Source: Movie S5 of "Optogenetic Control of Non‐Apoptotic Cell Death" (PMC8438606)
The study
The authors build light-controlled versions of proteins from cell death pathways and test them in cultured cells, bacteria and mice. One tool, LiPOP1, joins a mutated N-terminal fragment of MLKL to mCherry and the blue-light-responsive, multimerising domain of the plant protein CRY2.

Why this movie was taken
It tests whether light made inside the cell can replace an external lamp. A 786-O human renal carcinoma cell stably expresses LiPOP1 fused to the luciferase NanoLuc, which emits blue light (460 nm) when given its substrate furimazine (Fz, 10 µM). Left panel: merge; middle: mCherry (red), showing where the LiPOP1-NanoLuc protein is; right: transmitted light (DIC). Confocal time-lapse; the printed clock runs from 0.0 to 29.8 min over 358 frames, so about 5 s per frame (the legend says 2 s). The exact moment of Fz addition relative to 0.0 min is not stated. Scale bar 10 µm. No control cell is shown.

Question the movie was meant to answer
After Fz treatment, do the distribution of the tagged protein and the appearance of the cell change, and if so how and when?

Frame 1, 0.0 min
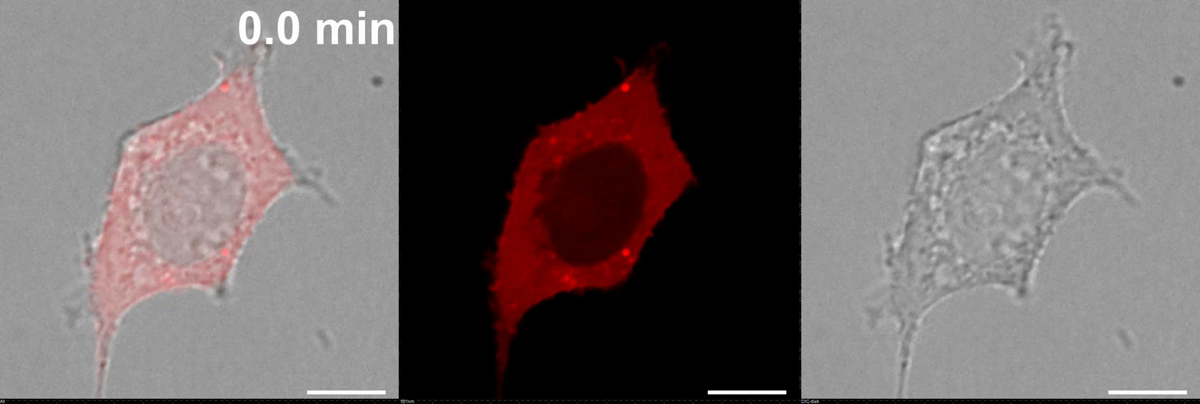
In necroptosis, the kinase RIPK3 normally phosphorylates MLKL, releasing its N-terminal helical bundle to oligomerise, bind acidic lipids of the plasma membrane and make it leaky. LiPOP1 bypasses those upstream steps: CRY2 multimerises when its flavin absorbs blue light, and this should bring the attached MLKL fragments together. Here NanoLuc, fused to the same protein, oxidises furimazine and supplies the blue photons or, being so close, may pass energy directly to CRY2. The experiment asks whether that internal source is enough to assemble the killer protein and damage the cell.

For now the 786-O cell looks intact: it is spread and anchored by tapering processes, with granular cytoplasm and a smooth oval nucleus, and no blebs or swelling. LiPOP1-NanoLuc is mostly dispersed through the cytosol, with no continuous enrichment at the cell edge, so most of it is probably not in large assemblies, although small oligomers would be invisible. The nucleus holds little of it, as expected for a fusion probably too large to diffuse freely through nuclear pores. A few bright puncta already exist, near the nucleus and at the upper edge. They could be early clusters, since the time of furimazine addition is unknown, or pre-existing aggregates or mCherry accumulated in lysosomes.

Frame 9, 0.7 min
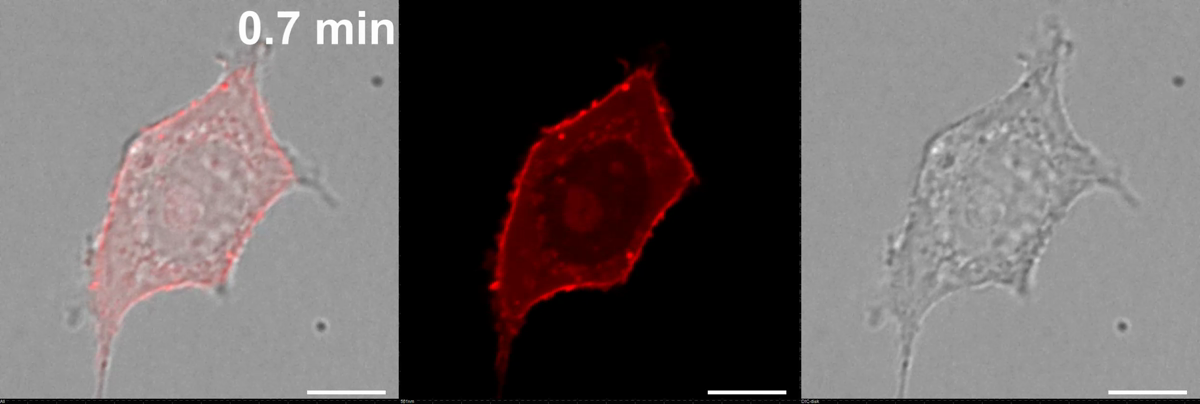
LiPOP1-NanoLuc leaves the cytosol and binds the plasma membrane within 40 s. The move begins between the first two frames: the cytosol loses about a third of its signal and the rim brightens by about 40%, each with a half-time near 10 s. Bleaching alone could not brighten the edge. A related MLKL-CRY2 fusion moves with a half-time of 2.6 s after a lamp pulse (PMC9709077), so furimazine entry, weaker internal light or clustering probably sets the slower pace here. Clustering would give the MLKL fragments many weak contacts with acidic lipids such as PIP2, so they stay bound.

A smaller pool gathers in round bodies inside the nucleus, probably nucleoli, while the nucleoplasm does not brighten. Protein already in the nucleus may thus be collecting there, where basic MLKL surfaces might stick to RNA. Fine puncta around the nucleus also stand out more, perhaps on internal membranes or simply unmasked by the dimmer cytosol.

The cell keeps its outline, with no blebs or swelling, so recruitment precedes visible damage; leakage is not measured. Furimazine-driven light fits, but a move that starts together with the imaging could also be triggered by imaging light. In the study's lamp-driven HeLa cell, a few seconds of mCherry imaging alone moved no protein, which makes the mCherry laser an unlikely trigger without excluding other light.

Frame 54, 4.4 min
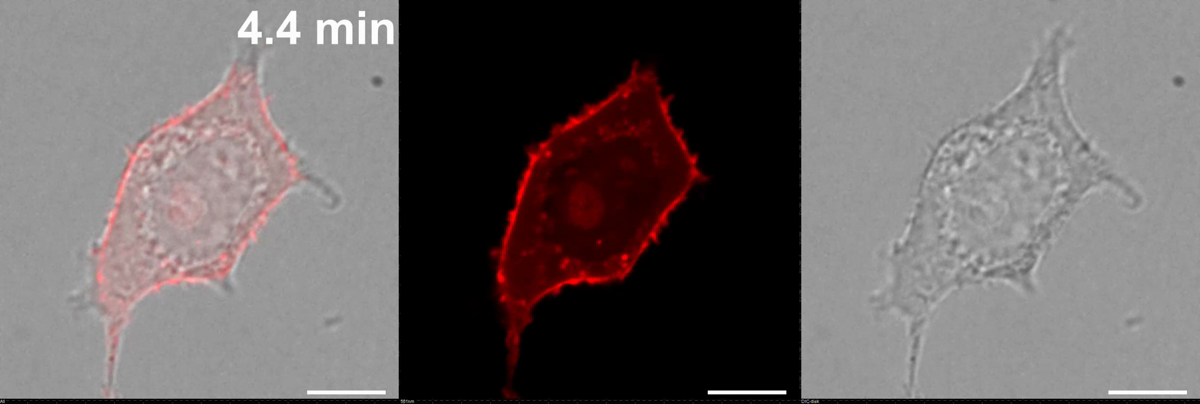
LiPOP1-NanoLuc keeps moving from cytosol to plasma membrane, but slowly: the cytosol dims by less than a fifth over almost four minutes while the rim stays bright. The fast phase probably drew on freely diffusing protein; the remainder may need further CRY2 clustering, although bleaching could add to the dimming. The nucleolar pool persists and is brighter than much of the surrounding cytosol, so it is retained for now, fading only slightly.

The cell edge changes too. From about 3 min, the labelled membrane grows more short spikes and knobs. These could be filopodia or retraction fibres now coated with protein, or membrane deformed by the bound clusters; shedding of damaged membrane, known from MLKL-driven necroptosis, is not visible here. Inside, granular organelles come to outline the nucleus more sharply, while the peripheral cytoplasm looks smoother, perhaps an early cytoskeletal or ionic response.

The cell remains anchored, without ballooning, so several minutes of membrane occupancy have not caused gross swelling. Small leaks could still exist, with the cell's ion pumps and membrane repair keeping pace: with a related MLKL-CRY2 tool, intracellular calcium rises within tens of seconds of light (PMC9709077).

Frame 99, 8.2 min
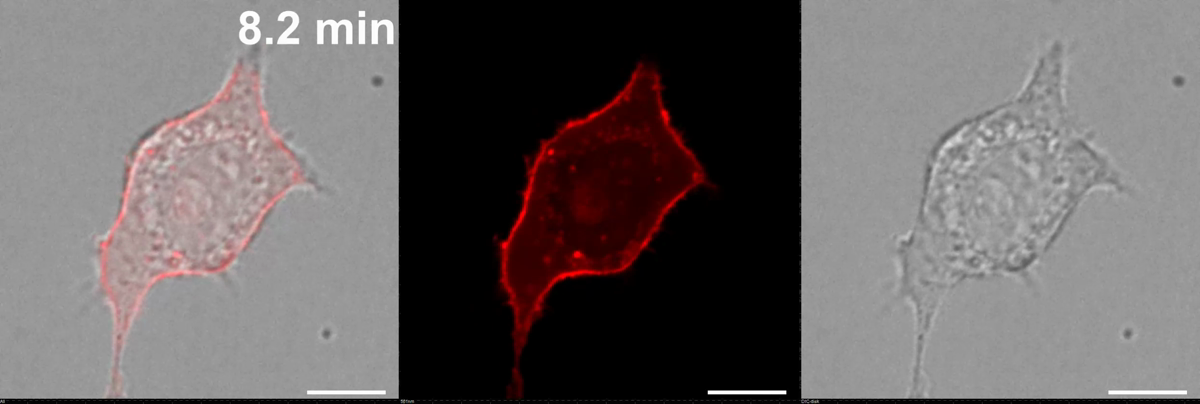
The cell has begun to change shape while LiPOP1-NanoLuc stays on its plasma membrane. From about 5 min, the curved side process thins and withdraws by almost 3 µm. The central body becomes rounder and bulges above a narrowing toward the lower lobe, and its margins gain contrast in DIC, as a thicker edge would, while the cell's outline shrinks slightly. Spikes on the labelled rim become most prominent at about 5.5-6.5 min, when a tuft of long protrusions grows from the upper flank; this then folds back against the edge, the coarse knobs flatten in places and fine spikes remain. Actomyosin contraction or loss of actin support would fit the retraction and folding; early water entry could contribute, but volume and leakage are not measured.

The bright puncta near the lower membrane, already present earlier, rearrange there, and one stands out most at 8.2 min. They could be endocytosed membrane, a known route for clearing MLKL (PMC10799905), or clusters drifting through focus.

The nucleolar pool loses about a third of its signal while the nucleoplasm and cytosol change much less. That difference argues against simple bleaching, so protein is probably leaving, unless the nucleolus is moving out of focus.

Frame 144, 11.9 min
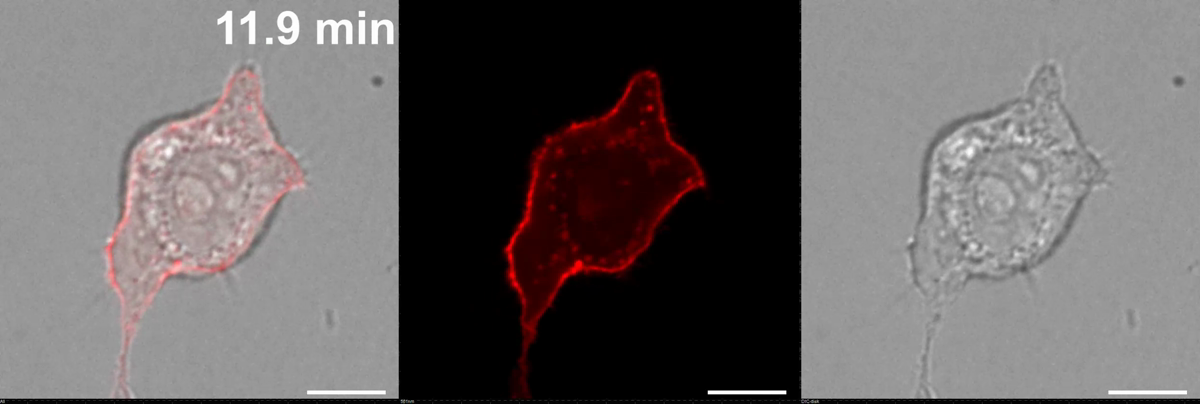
The cell is now losing its spread shape, slowly at first and faster after about 10.7 min. The upper process shortens to a blunt, rounded tip, the side process and lower lobe draw in, and the margin gains a heavy DIC shadow as the body probably thickens. Because the outline shrinks slightly, this is rounding up rather than obvious ballooning; weakened adhesion or contraction could cause it, with water entry contributing. The nucleus and nucleoli look clearer and granules cluster beside them, possibly reflecting ionic or water changes, or a focus shift as the cell rises.

LiPOP1-NanoLuc still lines the membrane, while more puncta appear around the nucleus and in the upper process. That favours a growing vesicular pool, perhaps endocytosed membrane, over clusters merely drifting through focus, although cytosolic clustering remains possible. One bright knob persists at the lower edge from about 9 min. The remaining cytosolic and nucleolar signal fades further, by redistribution or bleaching.

The rim now becomes smoother: its spikes grow sparser from about 9 min, leaving a few fine fibres, as the cell takes in or flattens its small protrusions.

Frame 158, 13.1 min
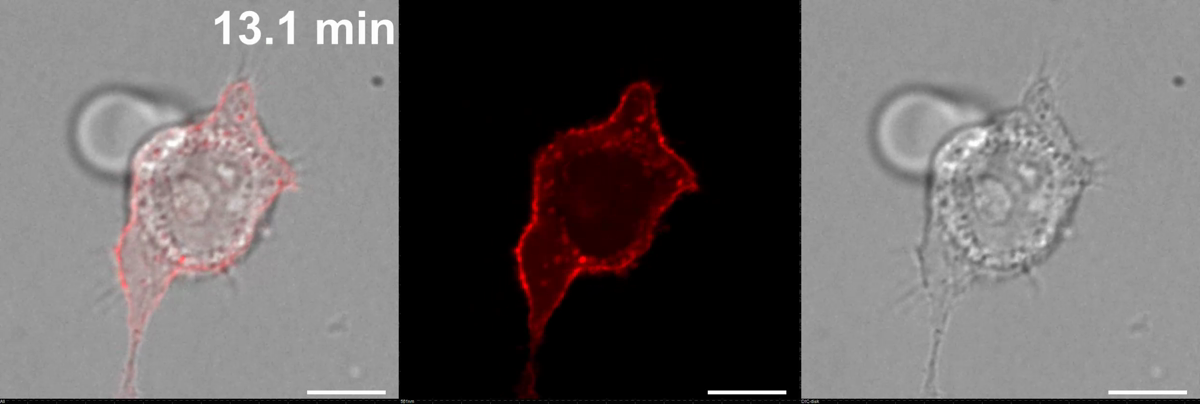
The cell now pushes out a large plasma-membrane bleb, the first plain sign of structural failure. It emerges from the upper flank by 12.1 min, is nearly 10 µm wide about 12 s later, and then lengthens outward. Its smooth, granule-free interior suggests membrane torn from the actin cortex and inflated by fluid. MLKL fragments probably admit ions, and water follows; clusters occupying PIP2 might also weaken membrane-cortex links. Contractile pressure alone can drive blebs, but the 12 min of prior membrane loading favours damage.

The bleb shows no mCherry rim. It is blurred in DIC, so it probably lies above the confocal plane, and its membrane could still carry LiPOP1-NanoLuc.

The cell body does not enlarge: its upper process keeps shortening, and more fine fibres, probably retraction fibres, stay outside the edge. Swelling is thus local so far. Labelled internal spots become more prominent as the rim looks weaker by 13.1 min, consistent with internalisation or the rising cell changing focus.

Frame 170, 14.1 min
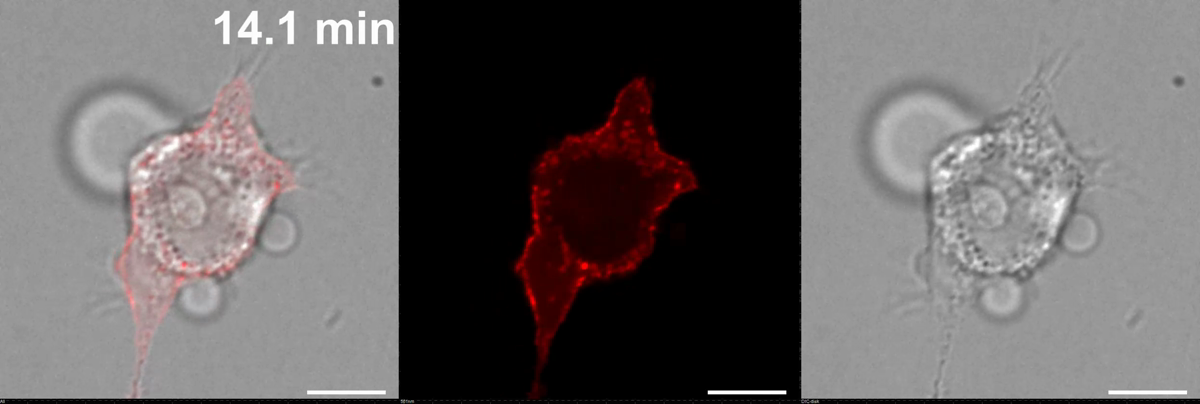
The plasma membrane is now failing at several sites. The first bleb keeps widening, to roughly 15 µm, while two new ones appear on the opposite side of the cell, at the lower flank and underside, and grow steadily to about 5 µm; a small bulge also starts beside the lower lobe. In other cells, blebs driven by cortical contraction usually retract over one to two minutes (PMC4632591) as a rebuilt cortex pulls the membrane back. None retracts here, which favours sustained fluid entry through leaky membrane, although pressure from the contracting body could help inflate them.

The first bleb and the underside bleb show no mCherry at all, not even the diffuse signal that inflowing cytosol should bring, so they probably lie outside the confocal plane and their membrane cannot be judged. The flank bleb begins to show faint diffuse mCherry, without a bright rim. In the study's lamp-driven HeLa cell, an in-focus bleb had an annexin V edge and diffuse mCherry but little LiPOP1 rim, so bound clusters may stay with the old membrane while lipid flows past them.

On the cell body, the rim breaks from a near-continuous line into beads, probably by further clustering, internalisation or uneven membrane folding. Diffuse mCherry persists in the lower lobe, so the large fusion protein has not been wholly lost and gross rupture is not evident.

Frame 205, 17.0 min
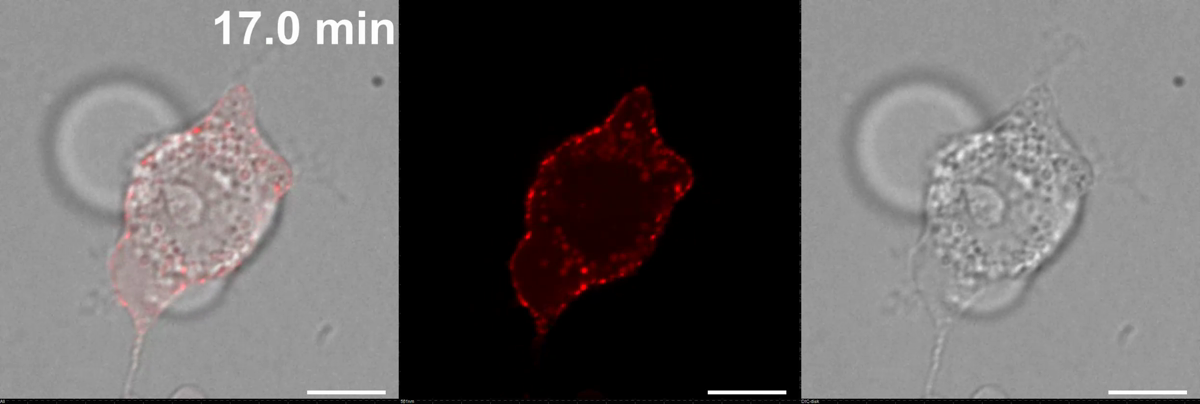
The blebs now broaden at their bases and fuse with the cell, so local failures are becoming one continuous expansion. The flank bleb flattens from about 15.5 min and is absorbed into the flank by 16.2 min; the underside bleb spreads between body and lower lobe and fills the notch there, while the largest bleb slowly widens to about 18 µm. The labelled section through the cell body does not grow, so most of the added space is still in the blebs. The bright DIC margin fades and small round vesicles stand out, as expected if water dilutes the cytoplasm and organelles swell, though a focus change could contribute. Ion entry through MLKL-damaged membrane, outrunning the pumps, is the probable driver.

The flank bleb shows diffuse mCherry that peaks at 15.3 min, at up to about two-thirds of the lower-lobe level and without a bright rim, so it holds cytosol while membrane-bound clusters stay on the cell body.

LiPOP1-NanoLuc remains as rim beads and internal puncta while the diffuse signal in the lower lobe falls by nearly half, through dilution, clustering, bleaching or leakage. The tail loses its label, but in DIC becomes a smooth, straight strand, as if pulled taut out of the confocal plane. There is no abrupt mCherry loss to indicate rupture.

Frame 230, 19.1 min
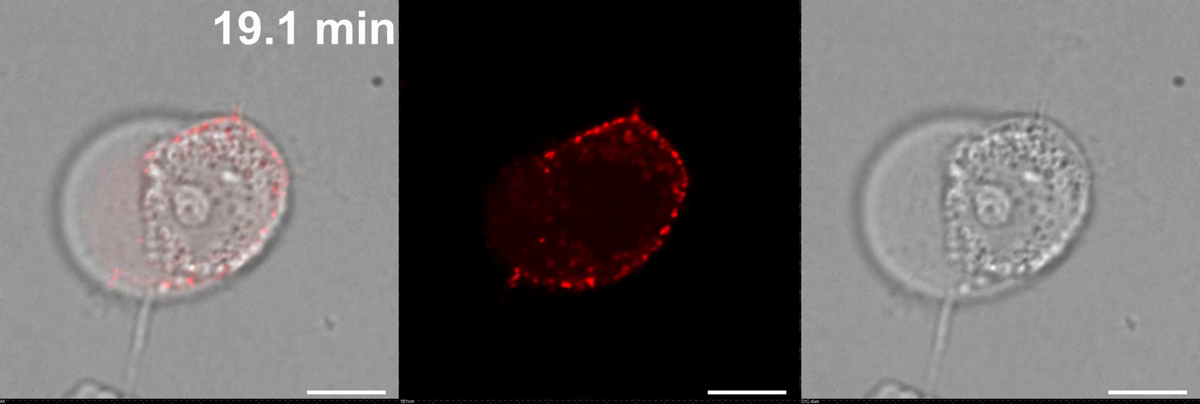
The cell passes from local blebbing to ballooning. Around 17.7 min, faint diffuse mCherry appears in the base of the large bleb and spreads outward, and by 18.4 min bleb, flank and lower lobe form one continuous bulge, about 23 µm across. The old edge of the lower lobe disappears as the two join. Their connection has probably widened as membrane tears from the cortex, with water following ions in through MLKL-damaged membrane. The upper process shrinks to a stub and the outline becomes a smooth oval, as expected when swelling unfolds membrane reserve and adhesion fails.

The granular organelles stay packed around the nucleus behind a sharp border, so a residual cytoskeletal mesh probably holds them while cytosol enters the bulge. The labelled part of the bulge begins well inside its DIC outline and then approaches it to within about 4 µm, so the bulge is probably expanding down into the confocal plane; this supports my earlier focus explanation. LiPOP1-NanoLuc makes only scattered beads along the bulge, some already at 17.7-18.0 min, but no bright rim. Most beads line the opposite flank, and a few dot the organelle border, perhaps remnants of the old edge. The retained diffuse signal argues against gross rupture.

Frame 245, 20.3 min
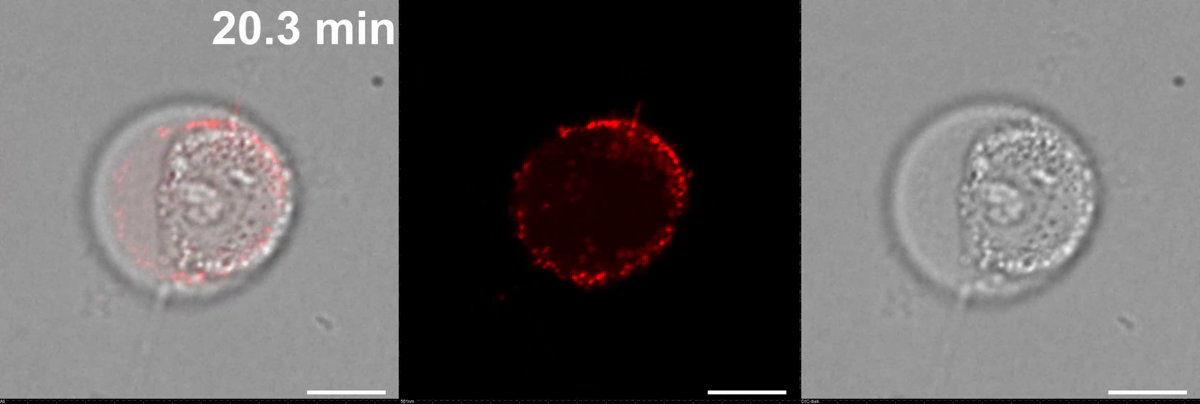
The cell completes its change from a two-part shape to a nearly spherical balloon. The shoulder between bulge and body fills, the long axis shortens and the short axis lengthens, giving a sphere about 25 µm across, without gain in outline area. Osmotic pressure probably drives this, now that cortex and adhesions no longer hold a shape; volume may also rise out of plane. The tail fades to a trace, through detachment or defocus, and a labelled spike at the lower edge withdraws, leaving a speck outside the cell.

LiPOP1-NanoLuc beads along the bulge become more numerous from 19.3 min and ring almost the whole cell by 20.3 min, while those at the old organelle border disappear. They may slide across the widened neck or form from cytosolic protein. But the ring lies about 3 µm inside the DIC outline, so the confocal plane probably cuts below the equator, where different membrane has come into view; the ring therefore does not by itself show that clusters crossed from old membrane into the bulge.

Organelles still occupy one side. The diffuse cytosolic signal falls almost to nuclear level, through membrane binding, dilution, bleaching, slow leakage or the changed plane; no abrupt loss marks rupture.

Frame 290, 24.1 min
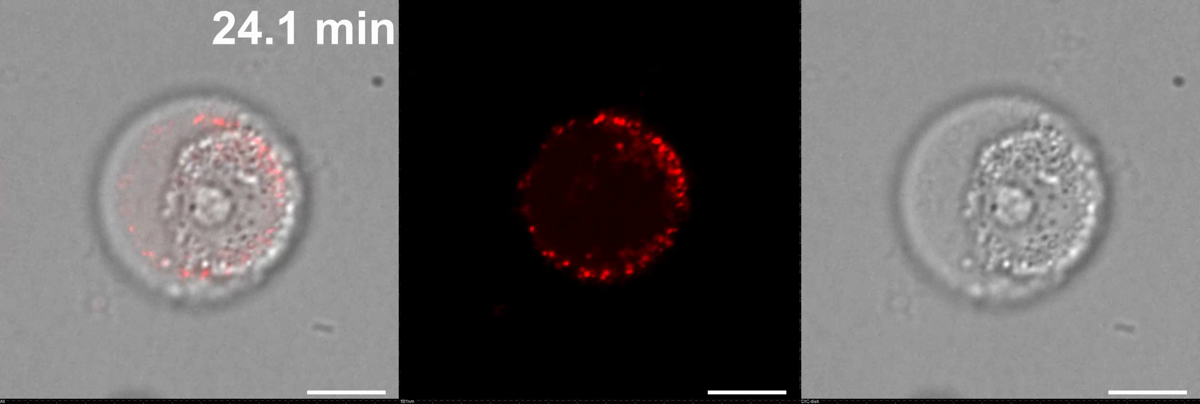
The ballooned cell now swells only slowly. It loses its remaining asymmetry by about 21 min, then widens evenly by about 4%, from roughly 24.5 to 25.4 µm, which is about a tenth in volume if it is a sphere. Water entry has therefore slowed sharply without quite stopping: the membrane may have used up most of its folds and can barely stretch further, or the leaks may have let ions approach equilibrium, reducing the osmotic drive. A small focus drift could add to the apparent growth.

LiPOP1-NanoLuc becomes more coarsely clustered. Its near-continuous arc beside the organelles breaks into separate beads, many of which keep their places, suggesting large, poorly mobile assemblies. Beads along the bulge stay sparser and dimmer, so that membrane carries less protein in this plane. The fine labelled spike fades, perhaps through retraction or defocus.

Inside, the sharp organelle border curves and loosens, and a few small vesicles or granules appear beyond it, so the mesh proposed earlier is probably weakening. The nucleolar material looks rounder and more compact, though rotation could contribute. The faint interior mCherry is no brighter over cytosol than over the nucleus and may partly be light from membrane above and below; it drops without the sudden step expected from gross rupture.

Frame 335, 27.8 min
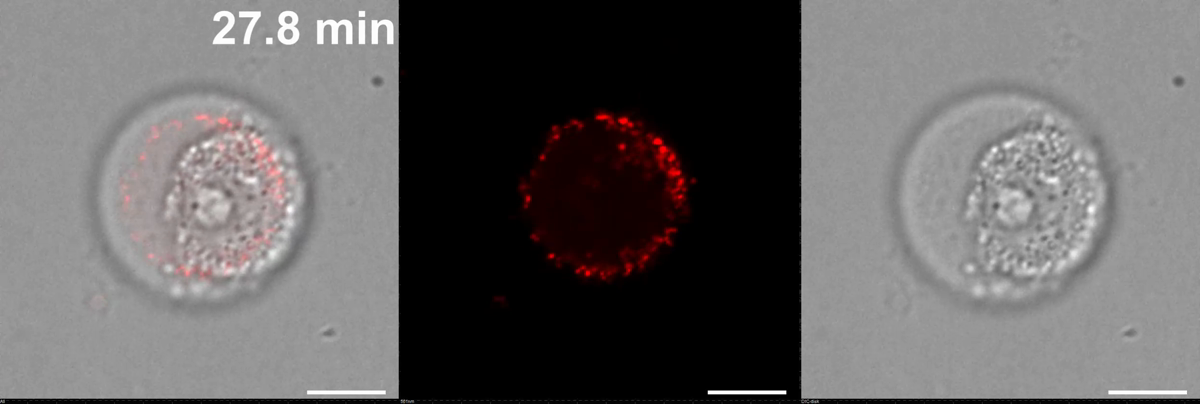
The ballooned cell approaches a plateau: over almost four minutes its diameter grows by only about 2%, to nearly 26 µm, and the nucleus and organelle mass barely move. Water entry and loss are therefore coming into balance, probably because leaks have run down the ion gradients. Without a viability or leakage dye, the movie cannot say whether the cell is already dead.

LiPOP1-NanoLuc clusters behave differently on the two sides. Beside the organelles they keep nearly the same pattern over two minutes, whereas along the bulge they change position and brightness within half a minute. Cluster size alone thus cannot explain the poor mobility I described earlier; residual cortex may hold the first group, while cortex-poor bulge membrane lets the others drift, though beads could also cross the focal plane.

The organelle border stays put, so the loosening I suggested has not progressed. The labelled speck outside the cell lies close to where the lower spike withdrew, so it is probably membrane left behind during retraction. The weak interior mCherry shows no sudden drop, so gross rupture is still not evident, but it is now as faint over cytosol as over the nucleus, and slow loss of soluble protein cannot be excluded.

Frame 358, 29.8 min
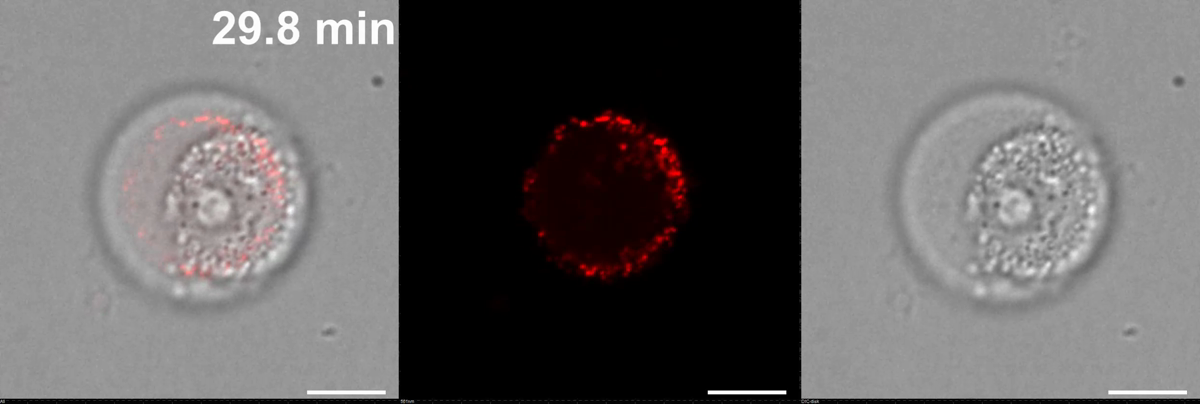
The ballooned cell ends the movie close to a steady state: over these two minutes its diameter, near 26 µm, no longer grows measurably, and the nucleus and organelle mass barely change, so ion and water balance has probably run down rather than been repaired.

LiPOP1-NanoLuc still behaves differently on the two sides. Clusters beside the organelles, and one internal punctum near them, keep their places, while beads on the bulge shift between views and become sparse on its lower part. This supports residual cortex holding the first group, although beads moving through the focal plane could also explain the loss. The labelled speck outside the cell jitters around a faint round outline in DIC, so it is probably a small vesicle, left at the retracted spike and loosely tethered to the substrate.

Weak interior mCherry remains, without visible rupture, but it is too faint and uniform to show how much soluble protein the cell retains. Overall, membrane recruitment took under a minute, but blebbing came at about 12 min and ballooning at 17-20 min. That order fits furimazine-driven LiPOP1 damage, but without a control cell it does not exclude imaging light.

